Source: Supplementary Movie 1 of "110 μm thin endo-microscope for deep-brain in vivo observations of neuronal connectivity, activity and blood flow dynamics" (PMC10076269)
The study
The authors build a laser-scanning endoscope from a single hair-thin multimode optical fibre, insert it into the brains of living, anaesthetised mice, and test it for imaging structure, calcium signals and blood flow.

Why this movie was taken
It is the volumetric version of a structural record made as a side-view probe advanced through the brain of a Thy1-GFP line M mouse. Green is GFP fluorescence, from labelled neurones; the movie's brightness scale is not stated. Short scans, typically 100 µm wide and in 9 focal planes 2.5 µm apart (about 15 to 35 µm from the probe tip), were taken at 0.3 Hz during insertion at 1 µm/s and stitched into one long strip. The strip's long axis is the probe's path; which end is the brain surface is not stated. This is a visualisation of a stitched volume, not a time-lapse; how the view changes between frames is not described. Scale bar 50 µm (the file description prints "mm", apparently an error).

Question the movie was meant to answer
What labelled structures can be seen along the probe's path, and how do they differ with position and focal plane?

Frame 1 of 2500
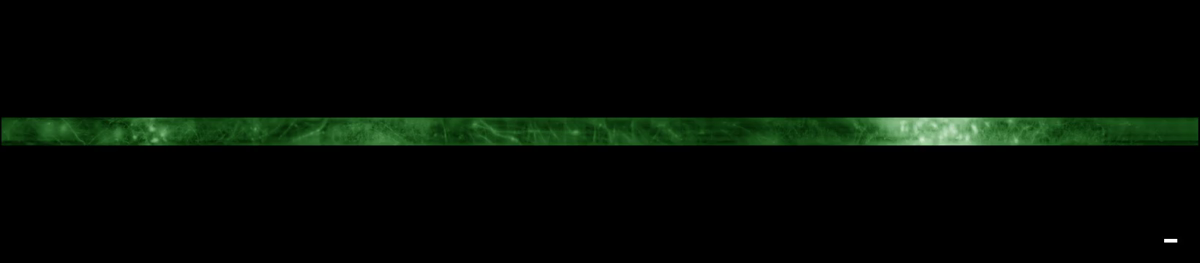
The tissue is a living mouse brain in which the Thy1 promoter drives GFP in only a subset of neurones. In line M, other work places most of these in the deep cortex, hippocampus and amygdala (PMC7726261). GFP diffuses through the cytoplasm, filling cell bodies, dendrites and axons, so it reports where labelled neurones lie, not whether they are firing. Dendrites collect synaptic input and axons carry output, often between regions. A probe track several millimetres long can therefore cross territories of cell bodies and the fibres linking them, and the focal planes can show how those parts are arranged beside the track.

At the start, labelling is clearly regional. One stretch holds a small cluster of bright, rounded spots, probably somata. A long middle stretch is dimmer and crossed by thin, sometimes curving processes, either axons or dendrites. Further along, GFP rises steeply in a dense zone with many compact bright spots, suggesting packed cell bodies within labelled neuropil; deep cortex, hippocampus and amygdala are all possible, because the strip's orientation is not given. Beyond it, mottled neuropil fades into an almost featureless end with only faint strands, which could be sparsely labelled tissue or the edge of the brain. This is stitched anatomy, so differences along it reflect position, not neurones changing.

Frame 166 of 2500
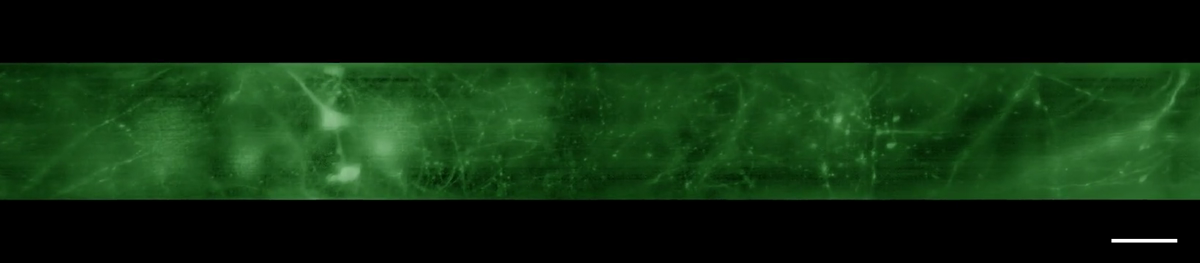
The neurones have not changed; the view has closed in on under a millimetre of the track, so single cells can now be told apart. The bright cluster noted earlier is indeed partly somata: two sharply focused cell bodies, roughly 15 to 20 µm across, lie beside softer glows that are probably labelled somata outside this focal plane. One soma sends a thick process obliquely away and a thinner one toward its neighbour. That polarity would suit a pyramidal cell with an apical dendrite, but the frame does not establish the cell type, and the apparent link does not show a synapse.

Around them, fine beaded processes form a loose meshwork, probably axons with varicosities where transmitter could be released. Farther along, a group of compact spots only a few micrometres wide is too small for most somata; large boutons, processes cut end-on or injury-related swellings are possible. Beyond it, fibres converge into a hazy oblique band, perhaps an axon bundle lying partly out of focus.

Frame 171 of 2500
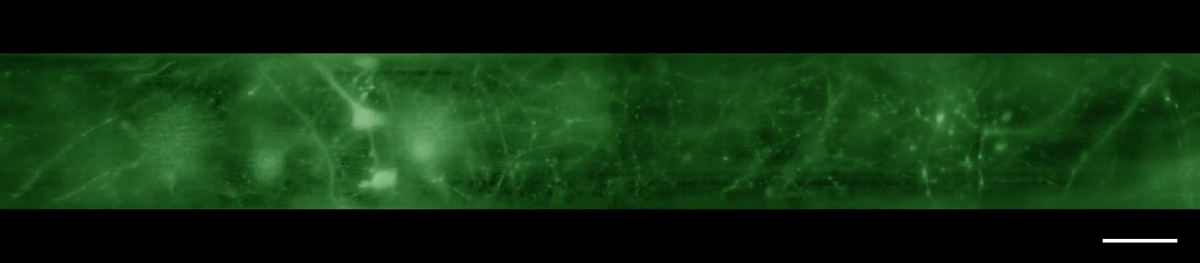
The neurones and their processes show no visible change: the same two somata, with the same thick oblique process, remain in sharp focus while the view closes in slightly. The hazy fibre band has only passed out of the field, so its loss says nothing about the axons in it.

Some of the compact spots noted earlier now appear to line up on thin processes running across the probe's path. That modestly favours varicosities, the swellings along axons that often hold synaptic vesicles, though injury-related beading could look similar. One of these lines also runs along an abrupt seam across the track, so stitching may have made it look straighter or more continuous than it is. Beyond the spots, a thicker, nearly straight process crosses the strip obliquely for roughly 100 µm. Its smoother outline would suit a dendrite, but its slight blur could hide spines and widen a thinner axon, and neither its soma nor its end is visible. If these readings are right, input-receiving and output-carrying processes of labelled cells mingle here, but contact between them is not shown.

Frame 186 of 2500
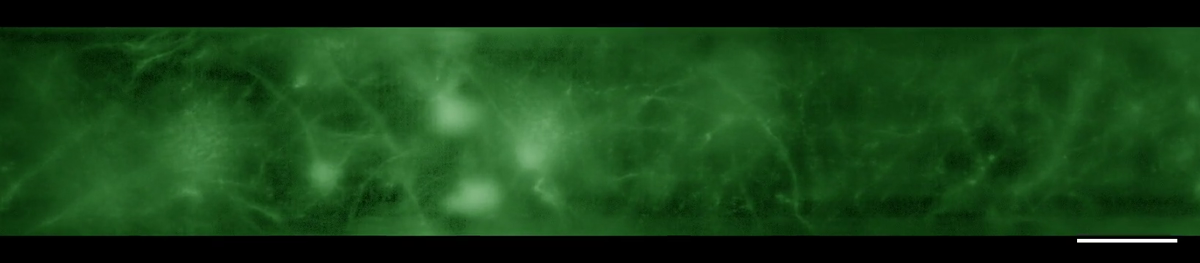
The labelled neurones are layered beside the track, and the view has now moved to a different focal plane, whose depth relative to the last is not stated. The two sharp somata blur together while softer neighbours gain definition, so these cells lie at different distances from the probe rather than losing or gaining GFP. This supports the earlier reading of those glows as out-of-focus somata. One now has a short, kinked process beside it. Another, smaller one is met by a curved process, probably its own dendrite, though a fibre passing over it would look similar.

The fine beaded meshwork and the thin link between the first two somata fade almost completely, as expected of thin processes confined to a shallow depth, whereas the thicker cell bodies persist as blurs. A long curving fibre emerges farther along. Small rounded dark gaps in the neuropil there are probably unlabelled cell bodies or vessels in cross-section.

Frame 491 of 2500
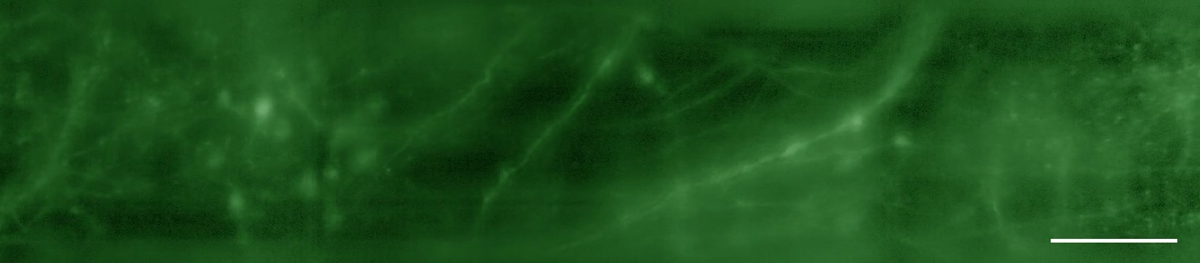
The labelled tissue gives way from a soma-containing patch to one dominated by long processes, as the view travels along the track and sweeps back and forth through focus; the neurones themselves show no change. Before leaving the field, the two somata and the thick process sharpened again, confirming that their earlier blur was focal. The compact spots likewise looked sharp and partly strung on thin processes, then softened into larger glows. One trails a straight streak along the track, so the advancing probe may have dragged it.

Beyond them, labelled processes run obliquely, several roughly parallel, through a region with little other GFP. One appears as a broad, hazy trunk that bends into a bright, knotted strand, with finer strands near the bend. In other planes the trunk sharpens to only about 4 µm across while the strand blurs, so this is probably a narrow process sloping through the imaged depth, not a thick trunk. A dendrite or a tight bundle of axons would both suit that width. The straight process I called smooth now shows irregular knots, which weakens the dendrite reading: axonal varicosities, or injury beading, are possible. Farther on, finely speckled neuropil begins, almost 2 mm short of the dense zone seen at the start.

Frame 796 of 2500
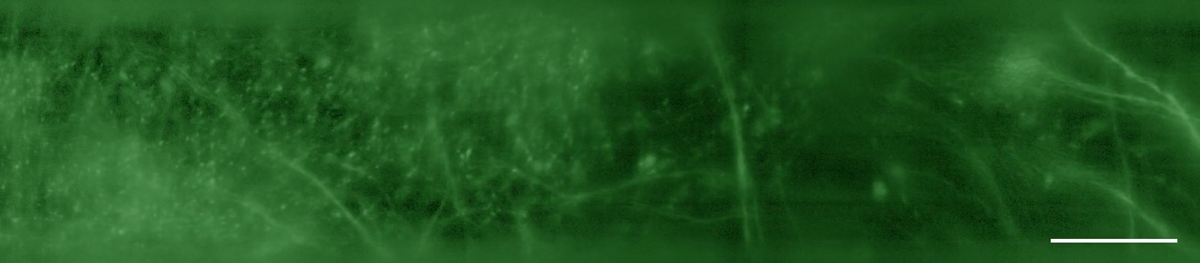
The labelled tissue changes from long processes to a punctate neuropil about 400 µm long, then back to sparse fibres, as the view moves along the track and through focus; the neurones show no change. Before leaving the field, the hazy trunk again narrowed to a single thin process beside a fan of fine, roughly parallel strands. The strands could join it as an axon bundle or merely run alongside, since no junction is resolved.

The speckled zone is filled with spots only a few micrometres across, probably boutons or thin processes cut end-on, and no clear somata. It lies far short of the dense zone described at the start, so it says nothing about whether cell bodies are packed there. Long oblique fibres crossed it most clearly where the spots around them blurred, so the two lie at partly different depths.

Farther on, GFP drops between processes. A fibre crossing the track now resolves into two close strands, and fine branches fan near a hazy glow, perhaps an out-of-focus soma with its dendrites, or simply tangled fibres.

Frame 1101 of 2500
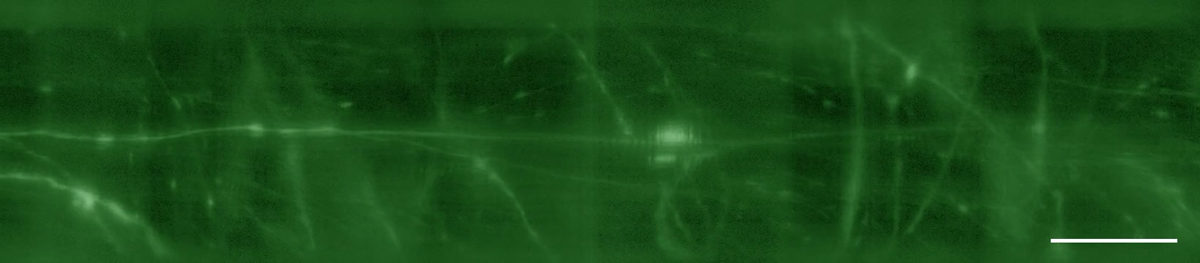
The labelled tissue passes from punctate neuropil into sparse territory crossed by long processes, as the view moves along the track and through focus; the neurones show no change. The puncta sharpened just as the crossing fibre blurred, so they occupy a different depth and reach past that fibre.

The hazy glow never resolved into a soma, although fine strands lead from it toward a bend where another process arrives and two leave. That could be a branch point, but two fibres touching or crossing would look the same. One departing process carries bright knots, probably varicosities or injury swellings. The other follows the track for well over 100 µm, also with small swellings, which favours an axon.

Its faint continuation reaches a bright body, perhaps a soma or large swelling. Stripes and a doubled outline suggest tissue motion or stitching has distorted it, so their connection is uncertain. Many thinner processes cross obliquely, at depths that come into focus separately.

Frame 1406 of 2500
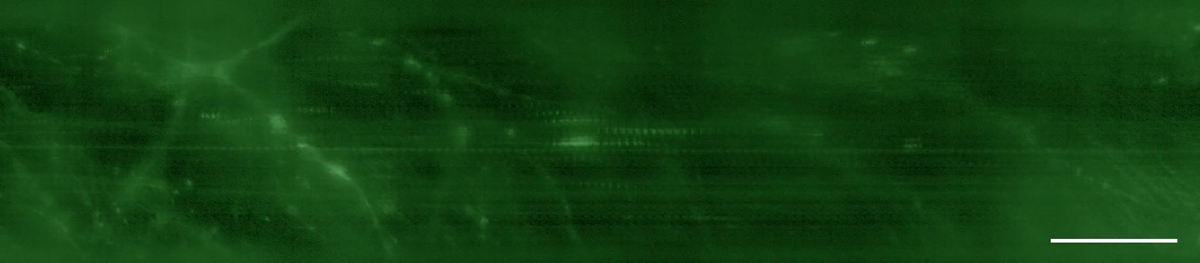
The labelled tissue thins from crossing fibres to a territory with little GFP, as the view moves along the track and through focus; the neurones show no change. At the boundary, at least four processes appear to radiate from one hazy point. In some planes that point sharpens into two small nodes about 11 µm apart, joined by a short link, with arms leaving each. No soma appears there, so branching processes or crossing fibres fit better than a multipolar neurone. The arms sharpen separately, so they spread over different depths. One, nearly 100 µm long, bears bright knots that could be varicosities, injury beading or dendritic swellings.

Beyond it, a compact bright spot is flanked by evenly spaced repeats along the track. Similar repeats appeared beside the earlier bright body, and suggest tissue dragged with the advancing probe and imaged repeatedly. Part of the long track-following process I favoured as an axon, especially its faint continuation, may therefore be a smear. Beyond this, only scattered puncta and faint oblique fibres remain.

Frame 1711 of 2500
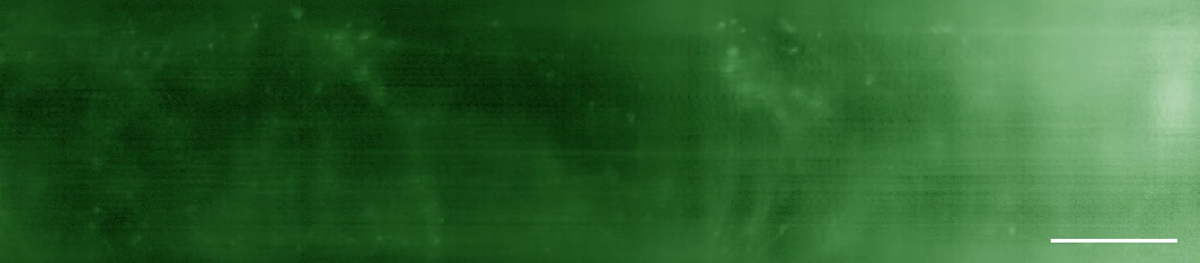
The labelled tissue changes from sparse fibres to a second punctate neuropil, then to a territory with far more GFP, as the view moves along the track and finally shifts mainly in focus; the neurones show no change. A fine oblique process leads toward the second punctate zone, where small spots are partly strung on thin strands, again suggesting boutons or injury beading.

At the next boundary, several gently curved, roughly parallel processes run across the track beside a cluster of bright knots about 40 µm long. These could be an axon bundle with swellings, or dendrites entering a cell layer; which region this is remains a guess. They blur in the current plane, while the diffuse glow beyond persists, consistent with much labelled material at other depths. Its brightest patch could be an out-of-focus soma or several.

GFP climbs here over roughly 180 µm of track, and this rise is the near border of the dense zone described at the start.

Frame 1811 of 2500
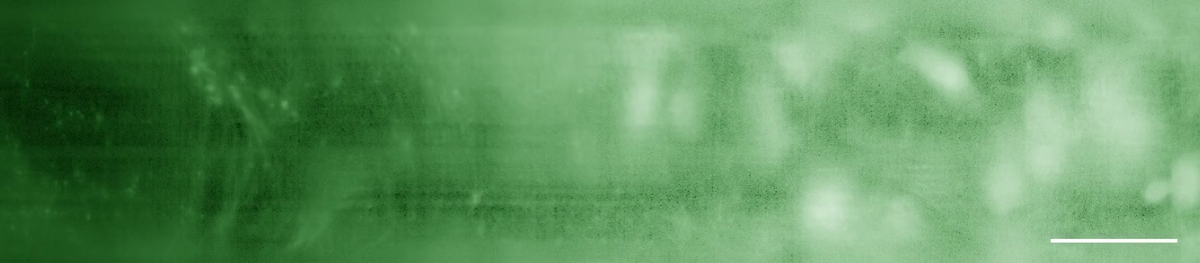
The probe's path now enters a territory rich in labelled cell bodies, supporting the first note's reading of the dense zone; the view travels along the track and through focus while the neurones show no change. The brightest patch separates into two adjacent bodies in some planes and merges in others. Beyond it, at least eight rounded or oval bodies, mostly 12 to 25 µm across, are probably somata, some overlapping out of focus. Dark gaps between them may hold unlabelled cells or vessels.

These somata scatter over more than 200 µm rather than forming one tight row. That could be cortical layer 5, an amygdala nucleus, or a hippocampal cell layer crossed obliquely; none is established.

Before them lies over 100 µm of diffuse GFP with few resolved bodies, probably neuropil plus out-of-focus glow. At its edge, the parallel processes sharpen again, and some knots lie along strands continuing toward them, favouring swellings on those processes. No process can be traced to a soma, so whether these fibres belong to these cells remains open.

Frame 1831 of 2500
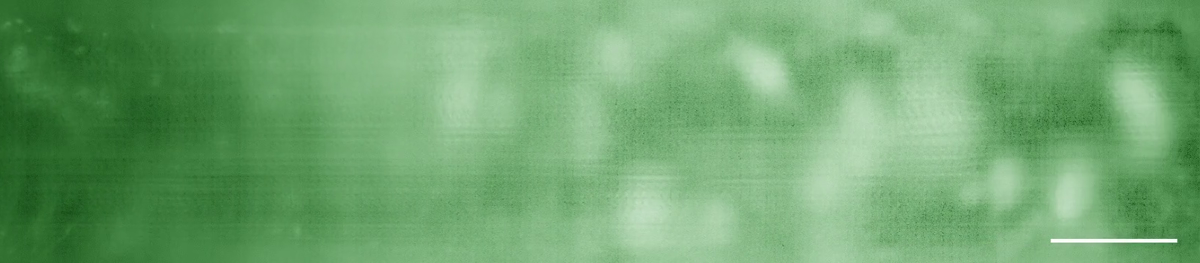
The territory of labelled cell bodies continues for at least another 70 µm along the track, so its somata now scatter over more than 250 µm. The view moves along and shifts focus while the neurones show no change. This breadth fits loosely scattered cells, as in cortical layer 5 or the amygdala, somewhat better than a compact hippocampal layer cut straight across, but an oblique cut remains possible.

Two new bodies appear. One is a compact oval of about 15 by 25 µm, probably a soma; a faint band slanting away beside it could be its process, although a fibre at another depth would look similar. The other is about 40 µm long, so it may be a soma with its dendrite base, two overlapping cells, or one stretched by tissue motion. A spindle-shaped soma earlier on the track tapers at one end in some planes, suggesting the start of a dendrite.

A small knob beside another soma fades with focus, as do the parallel processes and their knots, so the knob could be a dendrite stump or a separate cell.

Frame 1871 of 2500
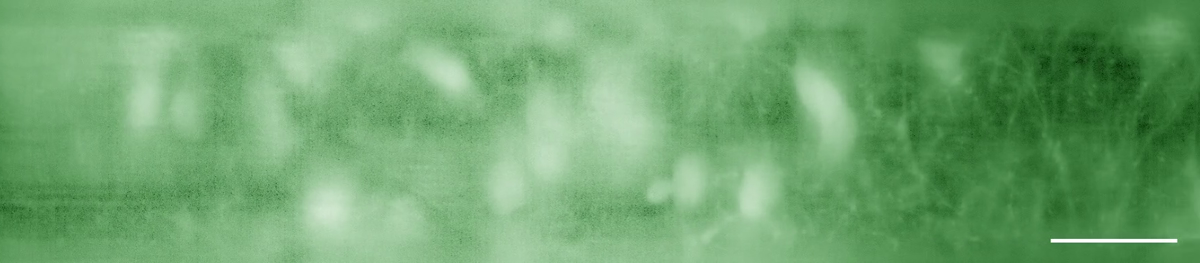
The territory of labelled cell bodies now ends fairly abruptly, giving way to darker neuropil threaded with fine, crossing and apparently branching processes. The view moves roughly 125 µm along the track and through focus while the neurones show no change. A fainter triangular body, probably a soma of pyramidal shape, lies just past the edge, so the somata in view span about 300 µm. The mesh beyond could be their dendrites, passing axons or both; such a border would suit the edge of a cell layer in cortex or hippocampus, or of a nucleus such as those in the amygdala.

Focus also separates some cells: one long pale body resolves into at least two, probably neighbouring somata. The 40 µm body sharpens into one curved, tapering shape, favouring a soma with its dendrite base over two overlapping cells, although motion could still stretch it. Near the compact oval soma, the slanting band sharpens into a thin process reaching toward its base, probably a dendrite or axon. The knob returns as a small rounded body almost touching its neighbour, still a possible dendrite stump.

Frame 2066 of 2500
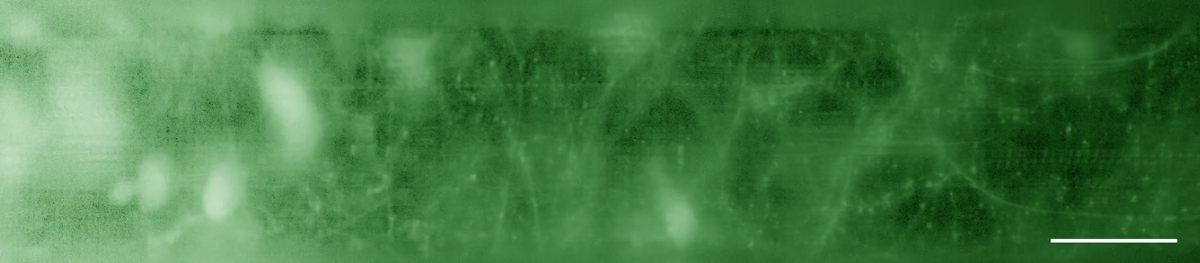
The labelled tissue becomes a dimmer, fibre-rich neuropil beyond the soma territory, as the view travels about 210 µm along the track with some change of focus; the neurones show no change. Labelled somata do not stop at the triangular body. About 100 µm farther on lies a small, isolated pear-shaped body, roughly 12 by 20 µm, which tapers toward a faint process in some planes, probably a labelled neurone with the start of a dendrite. Such a straggler suits loosely scattered cells, as in cortex or amygdala, slightly better than a tight hippocampal layer, but does not exclude the latter.

The mesh resolves into many fine puncta, partly strung on thin strands, plus broader hazy processes. The beading favours axons with boutons among the dendrites, although injury beading remains possible. Some processes curve beside dark gaps up to about 40 µm wide, too large for most single somata, so perhaps vessels or groups of unlabelled cells. Farthest along, long curved fibres cross sparser neuropil, their origins and targets unseen.

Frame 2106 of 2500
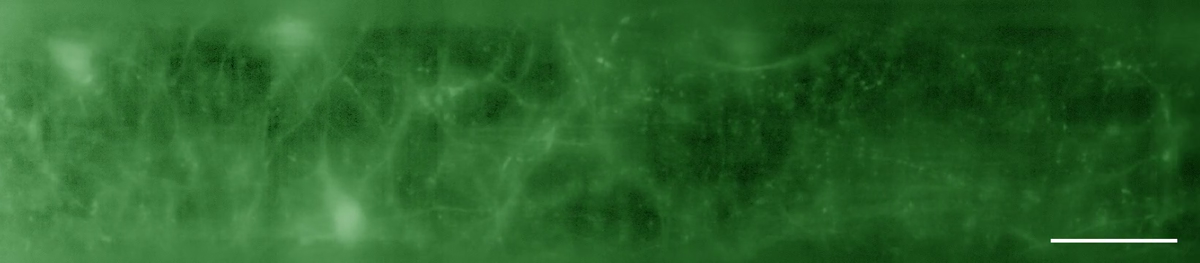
The labelled tissue changes from fibre-rich neuropil to dimmer territory with fewer thick processes as the view leaves the main soma zone, travelling about 130 µm along the track and through focus; the neurones show no change. In the current planes, the hazy broad processes I described resolve into a mesh of thinner crossing strands, some meeting at a bright branched patch. This could be a dendritic branch point, but overlapping fibres would look the same. The pear-shaped body now tapers more clearly into a faint process, strengthening its reading as a soma with the start of a dendrite. Two hazy glows, one lying between it and the triangular body and one farther along beside a curved fibre, could be out-of-focus somata, so it may be less isolated than I wrote.

The long curved fibre fades as the mesh sharpens, placing them at different depths. Beyond, numerous fine puncta and a beaded strand suggest thin axons with boutons, though cut processes or injury beading remain possible. The large dark gap there persists through focus but contains puncta in some planes, which argues against one vessel filling it.

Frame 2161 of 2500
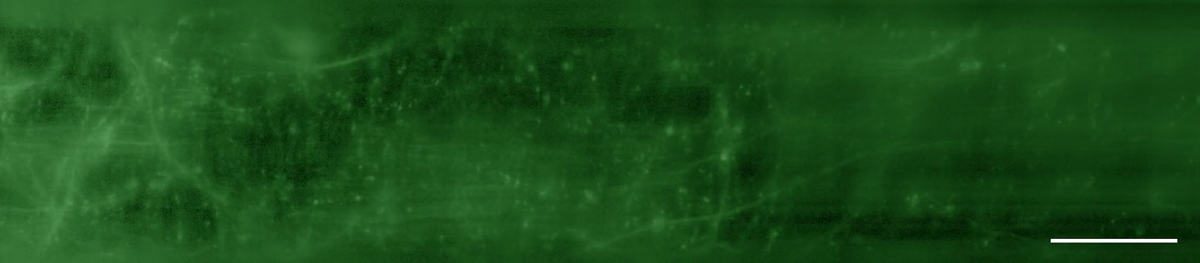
The labelled tissue now passes from the last fibre mesh into a third punctate neuropil about 250 µm long, then abruptly into a dimmer territory, as the view travels about 170 µm along the track and through focus; the neurones show no change. Spots in this stretch are roughly two-thirds as numerous per length as in the first punctate zone and about twice as numerous as in the second. They fall to about a third at an abrupt seam across the track. They blurred and sharpened with focus and are probably boutons or cut processes. The pear-shaped soma has left the field and no new distinct soma appears. The hazy glow beside the curved fibre never sharpened, so its identity as a soma stays unproven.

In some intermediate planes, a smooth, thin process left the mesh, bent and followed the track for over 100 µm. It may continue into a faint fibre farther on, which would suit an axon passing through.

Some spots in the large dark gap form evenly spaced rows, suggesting motion or stitching repeats, so my argument against a vessel there is weaker. Likewise, the beaded strand lies at the seam and may be partly artefact.

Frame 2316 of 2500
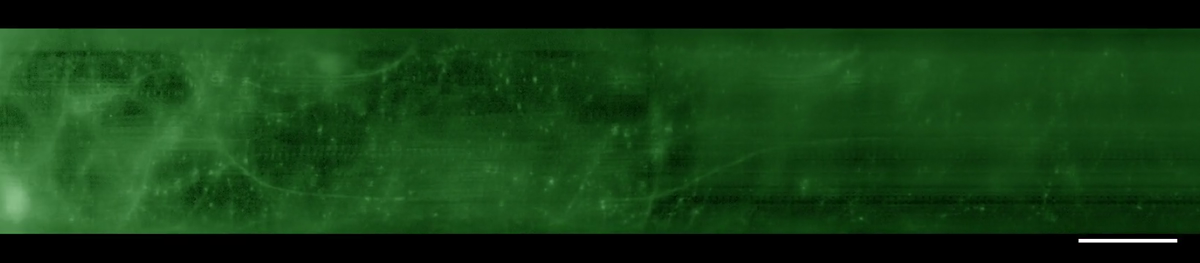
The labelled tissue fades from punctate neuropil into dim territory holding only scattered puncta, a faint beaded strand and a few thin fibres. The view advances about 75 µm, cycles through focus, then widens; the neurones show no change. No sharp soma appears in this dim stretch, which could be sparsely labelled tissue or the brain's edge.

The smooth process leaving the mesh and the faint fibre farther on are clearest in the same planes, modestly supporting one passing axon, perhaps over 300 µm long. However, about 100 µm between them remains unresolved, so two axons are possible.

The faint fibre crosses the abrupt seam without a visible break, so little tissue seems to be missing there and the loss of puncta beyond it is probably real. At the seam, the beaded strand sharpens into a curve in some planes and blurs in others, so I now favour a real process there over a purely stitching artefact. The glow beside the curved fibre never sharpens, even when that fibre does. As the view widens, a bright blurred body re-enters at the mesh's near edge, probably the pear-shaped soma out of focus.

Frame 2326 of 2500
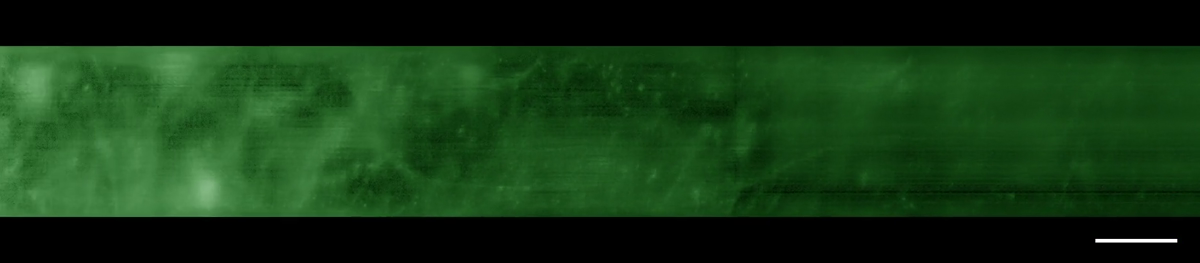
The labelled neurones show no change; the view widens back toward the soma zone while focus moves to a plane where fine processes and puncta are lost but thicker, brighter structures persist. The pear-shaped soma remains a broad glow, and a second blurred body re-enters about 105 µm nearer the soma zone. That spacing matches the triangular body, although the hazy glow between the two cells is another candidate.

The smooth process leaving the mesh and the faint fibre beyond the seam dim together, again placing them at similar depths. This fits one passing axon, but their join stays unresolved. In the mesh, broad bands outlast the puncta, probably because dendrites or bundles spread over more depth than single boutons, although blur could merge many thin fibres.

The dim territory shows no soma-like glow even in this blurred plane, making a labelled soma just outside focus there less likely. Sparse labelling and the brain's edge both remain possible.

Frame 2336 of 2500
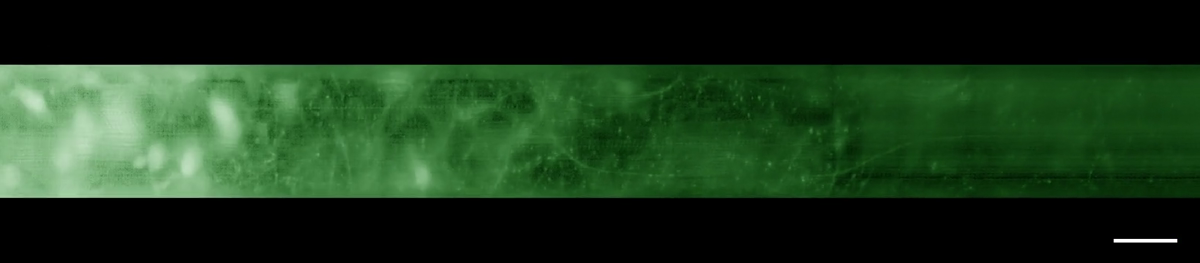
The packed labelled somata border the fibre-rich neuropil directly, and the view has widened by about 200 µm to show both sides of that boundary while focus shifts; the neurones show no change. GFP stays high among the cell bodies, then falls within roughly 50 µm of the long tapering soma. The compact oval soma, its smaller neighbour and the attached knob are separately visible, while bodies deeper in the zone merge into broad glows, as expected of cells at several depths.

The blurred body past the boundary is now best identified as the triangular one: it lies about 50 µm beyond the tapering soma and 105 µm before the pear-shaped one. The hazy glow I offered as an alternative is separate and much nearer the pear-shaped soma.

Puncta and thin processes sharpen again in the neuropil. The smooth process and faint fibre return together, again suggesting similar depth, but the gap between them still leaves one or two axons possible.

